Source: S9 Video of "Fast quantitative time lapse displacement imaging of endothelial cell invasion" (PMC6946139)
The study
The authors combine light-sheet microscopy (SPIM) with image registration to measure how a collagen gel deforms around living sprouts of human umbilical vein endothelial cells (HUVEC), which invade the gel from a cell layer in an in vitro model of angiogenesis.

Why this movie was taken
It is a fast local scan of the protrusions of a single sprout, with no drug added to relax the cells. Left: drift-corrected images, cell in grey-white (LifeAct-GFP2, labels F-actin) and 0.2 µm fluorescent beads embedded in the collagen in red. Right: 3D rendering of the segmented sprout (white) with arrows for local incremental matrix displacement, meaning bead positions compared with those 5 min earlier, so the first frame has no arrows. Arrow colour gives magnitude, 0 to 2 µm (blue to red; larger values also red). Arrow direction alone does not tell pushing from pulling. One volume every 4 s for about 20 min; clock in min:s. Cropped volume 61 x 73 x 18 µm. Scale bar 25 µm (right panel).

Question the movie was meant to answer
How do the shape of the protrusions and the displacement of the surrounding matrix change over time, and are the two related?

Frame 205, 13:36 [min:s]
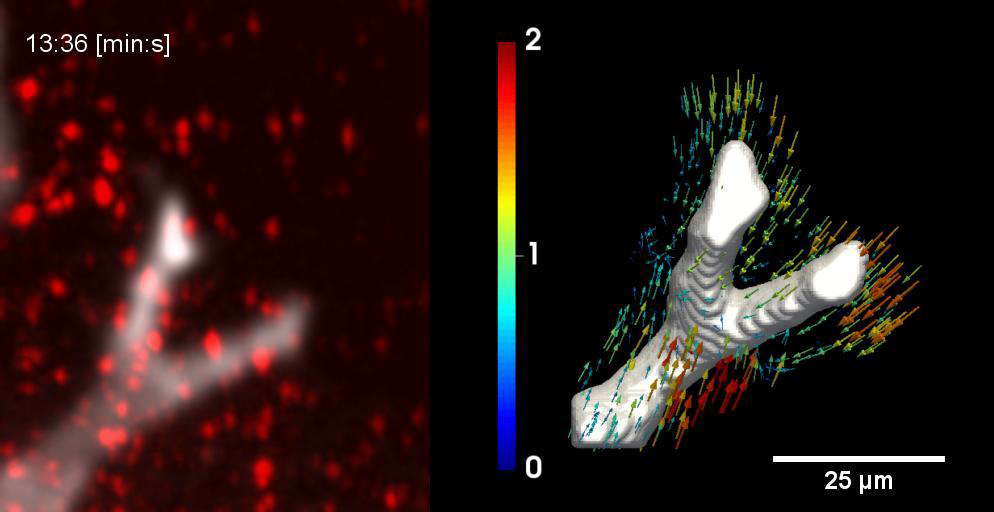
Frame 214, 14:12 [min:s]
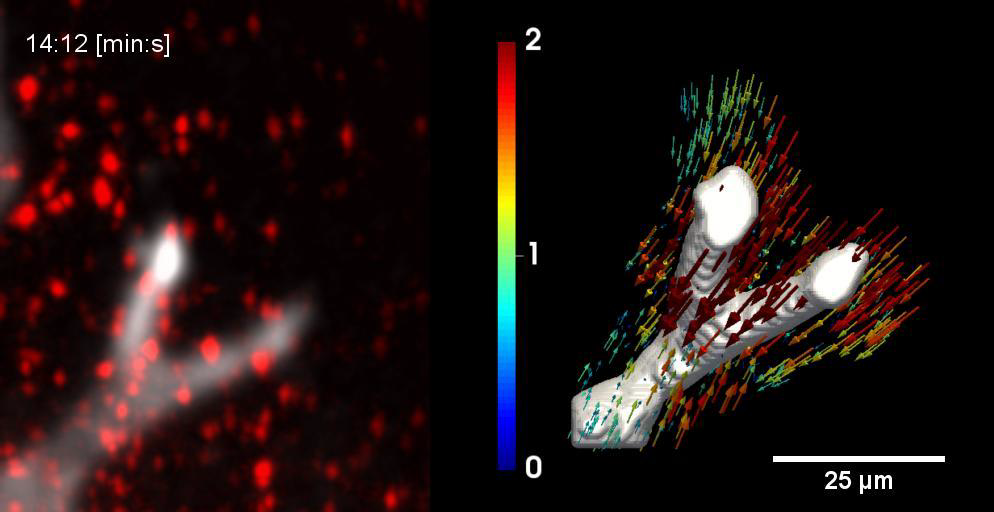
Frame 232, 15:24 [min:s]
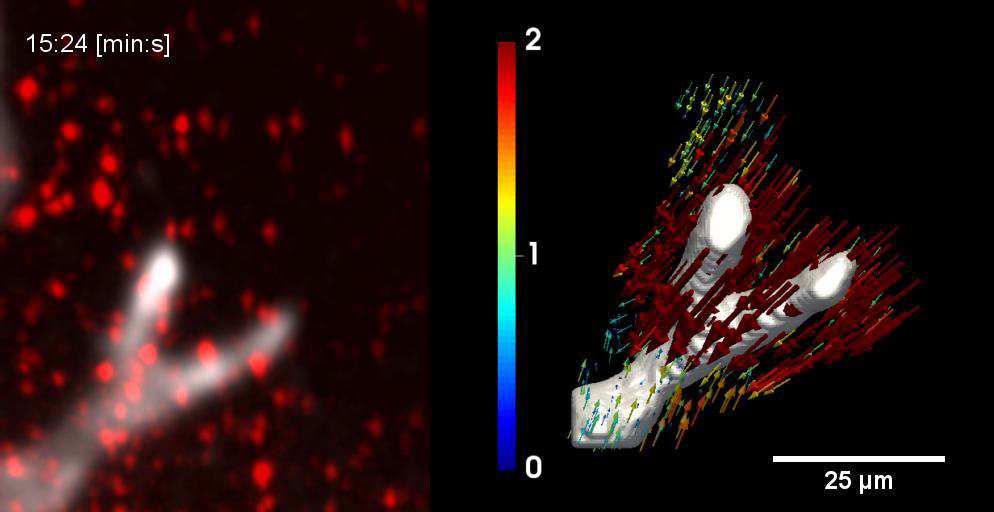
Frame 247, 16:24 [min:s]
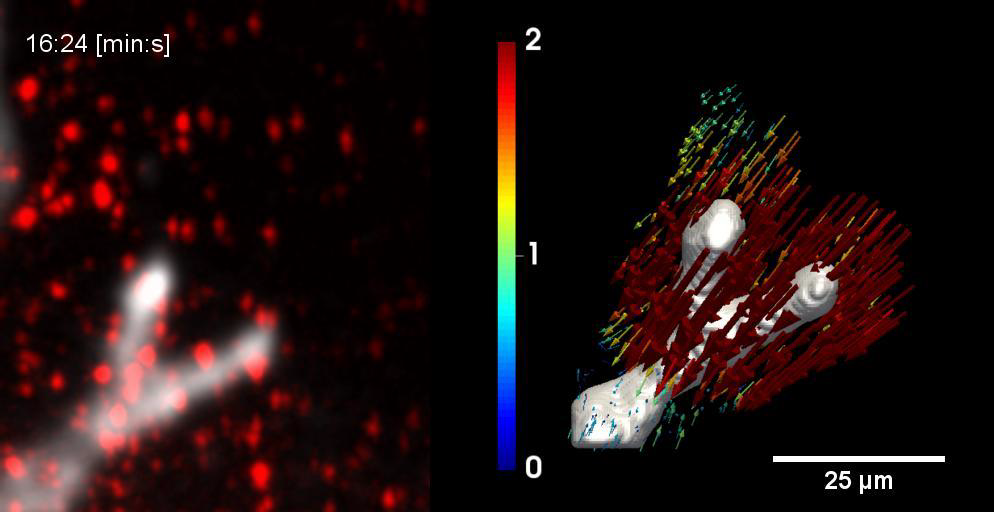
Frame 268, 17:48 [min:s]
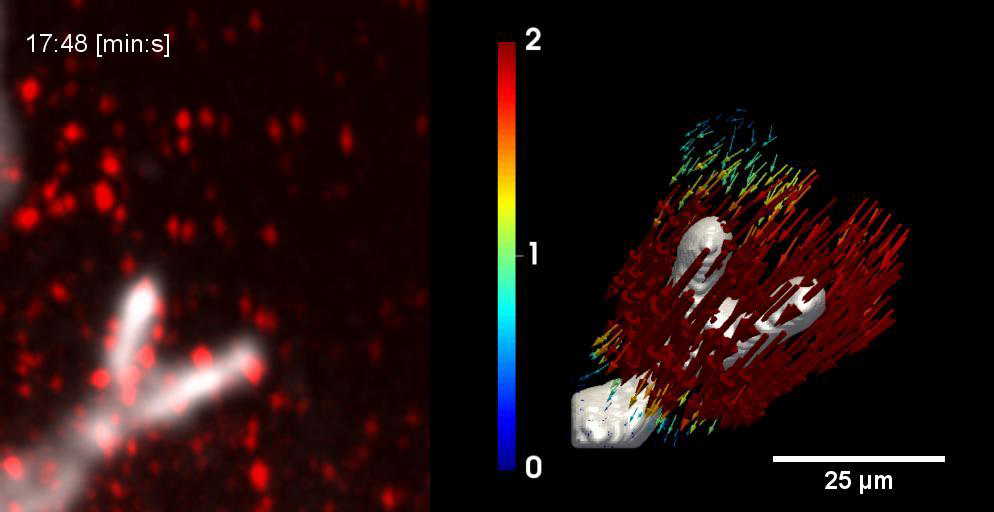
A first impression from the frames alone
The point on which collagen converges travels rearward along the sprout. Seen: at 12:28 arrows from the stalk, the longer tip and the shorter tip point toward a quiet zone at the longer shaft and the gap between branches. At 13:36 the quiet zone lies around the lower shaft and fork, at 15:24 it is in the stalk, and at 17:48 it is near the stalk's edge of the field. Inference: either a zone of contractility moves from a branch toward the cell body, or adhesions fail progressively from front to rear so that the force balance point moves back. The notes report a move from fork to stalk; the earlier position ahead of the fork makes this look like a continuous rearward shift. The 5 min window blurs its timing.

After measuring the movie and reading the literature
Collagen pull gathers at the fork and stays
In the one retracting blood-vessel sprout filmed, the quiet zone in the arrows slides down the stalk, but tracked beads show that the place where collagen is drawn together reaches the fork soon after 12:30 and stays near it for about two minutes, so the long slide is mostly an effect of the 5-minute comparison.

Limits first. This is one event in one sprout, seen in projection, without any myosin, Rho or adhesion label. Its cause cannot be tested here, and neither opened companion movie offers a repeat.

The first reader saw the quiet zone in the arrows slide from between the branches through the fork to the base of the stalk. That slide is real. The inference that the pulling site itself moves steadily to the cell body is not supported.

The arrows compare each moment with five minutes earlier, so I tracked the beads over 16-40 s windows. Until about 12:30, collagen near the stalk moves tipward and collagen beyond the tips moves inward, gathering over a broad, poorly localised zone ahead of the fork that already includes the fork weakly. Between 12:24 and 12:36 the typical motion just ahead of the fork reverses. The gel between the branches changes from shrinking (-0.041 per min) to expanding (+0.041), while shrinkage at the fork grows from -0.021 to -0.104 per min. From 12:40 to 14:40 the strongest convergence stays at the fork, within bootstrap error.

A step fits better than steady travel in 57 of 60 bead bootstraps, and simulated travel and simulated steps are told apart in 25 of 25 runs each. However, a shift taking anything up to four minutes and then stopping near the fork fits as well as a step, so I do not claim a sudden jump. Another fit lets the centre drift back about 4 µm by 14:40, and after 15:00 the position cannot be measured.

Why does the movie look continuous? Fixed patterns passed through the five-minute window reproduce the zero line's slide closely, though not every convergence position. The zero line also moves with any overall rearward motion.

Active pulling near the fork is likely, since beads there moved back 2.4-4.1 µm after 0.4-1.2 µm of forward load. Release at the front, or passive stretching of the front by the fork, remain open. Fork F-actin rises only later.

The paper reports the retraction and infers pulling. Its Fig 3 shows that the long branch was already shortening and paused near 13 min, so the change lies between two shortening bouts. It plots no convergence position; S9 Fig could not be opened. Alternating contraction and extension at HUVEC branches is known (PMC7345655), as are pull and release around tip cells (PMC4763258). What is left is a dated single case, and a caution about reading travel from long-lag fields.

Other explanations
(a) A contractile zone moving continuously along the sprout. Travel at a steady rate through 10:40-14:52 is disfavoured (step better in 57 of 60 bootstraps), but an approach lasting up to about 4 min that then stops near the fork is not excluded, and slow drift of a few µm or late travel after 15:00 is untested. About 25% for the approach phase; under 10% for sustained travel before 15:00.
(b) Front-to-rear adhesion failure as sole cause. For: shaft/gap and long-tip zones re-expand (+0.041, +0.032) and upper-left beads recoil (-0.26, -0.13 µm). Against: the few beads farthest ahead keep moving inward (5 beads at s > 40, about -0.2 to -0.4 µm/min) and the two groups ahead of the fork reverse together. No adhesion label. About 15%.
(c) Fork contraction passively stretching the gel ahead. Not separable from release. About 30%.
(d) Drift or choice of zero. Shifts the zero line, not the divergence; distant groups do not move together. Under 5% for the divergence change.
(e) Out-of-plane motion. Not testable from the 2D panel. About 5%.

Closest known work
Nearest outside the source: PMC7345655 (opened, passages): in HUVEC in collagen 'each branch generated alternate contractile-extensible distortions'. Same: local switching between gel contraction and extension at branches. Left as new: in one sprout, front gel re-expanding while the fork gel contracts, dated to about 12:24-12:40.
PMC6946139 (source, opened): same cell and retraction, read as increased pulling; no position of convergence found.
PMC4763258 (opened, passages): pull, release and retraction-related push around tip-cell lamellipodia in collagen; 15-20 min sampling, no convergence position in the passages read.
PMC11378911 (opened, passages): Rho pulses and propagating waves in retracting endothelial cells; possible mechanism, untested here, and no collagen deformation in the passages read.
PMC8044977, PMC2764386, PMC7265309, PMC6863396: search openings only.

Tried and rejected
Steady travel of convergence over 10:40-14:52 (disfavoured, 57 of 60 bootstraps). A single fixed point (residual 37.6 against 34.65). My own claim of a jump within half a minute: withdrawn, because ramps of 0-240 s fit equally. My own wording 'at retraction onset': withdrawn, because Fig 3i shows the long branch shortening from about 8 min. Uniform drift. Recoil alone. Fork F-actin rise as trigger (it comes later). S9 Fig could not be opened. Repeat in S7 not possible.

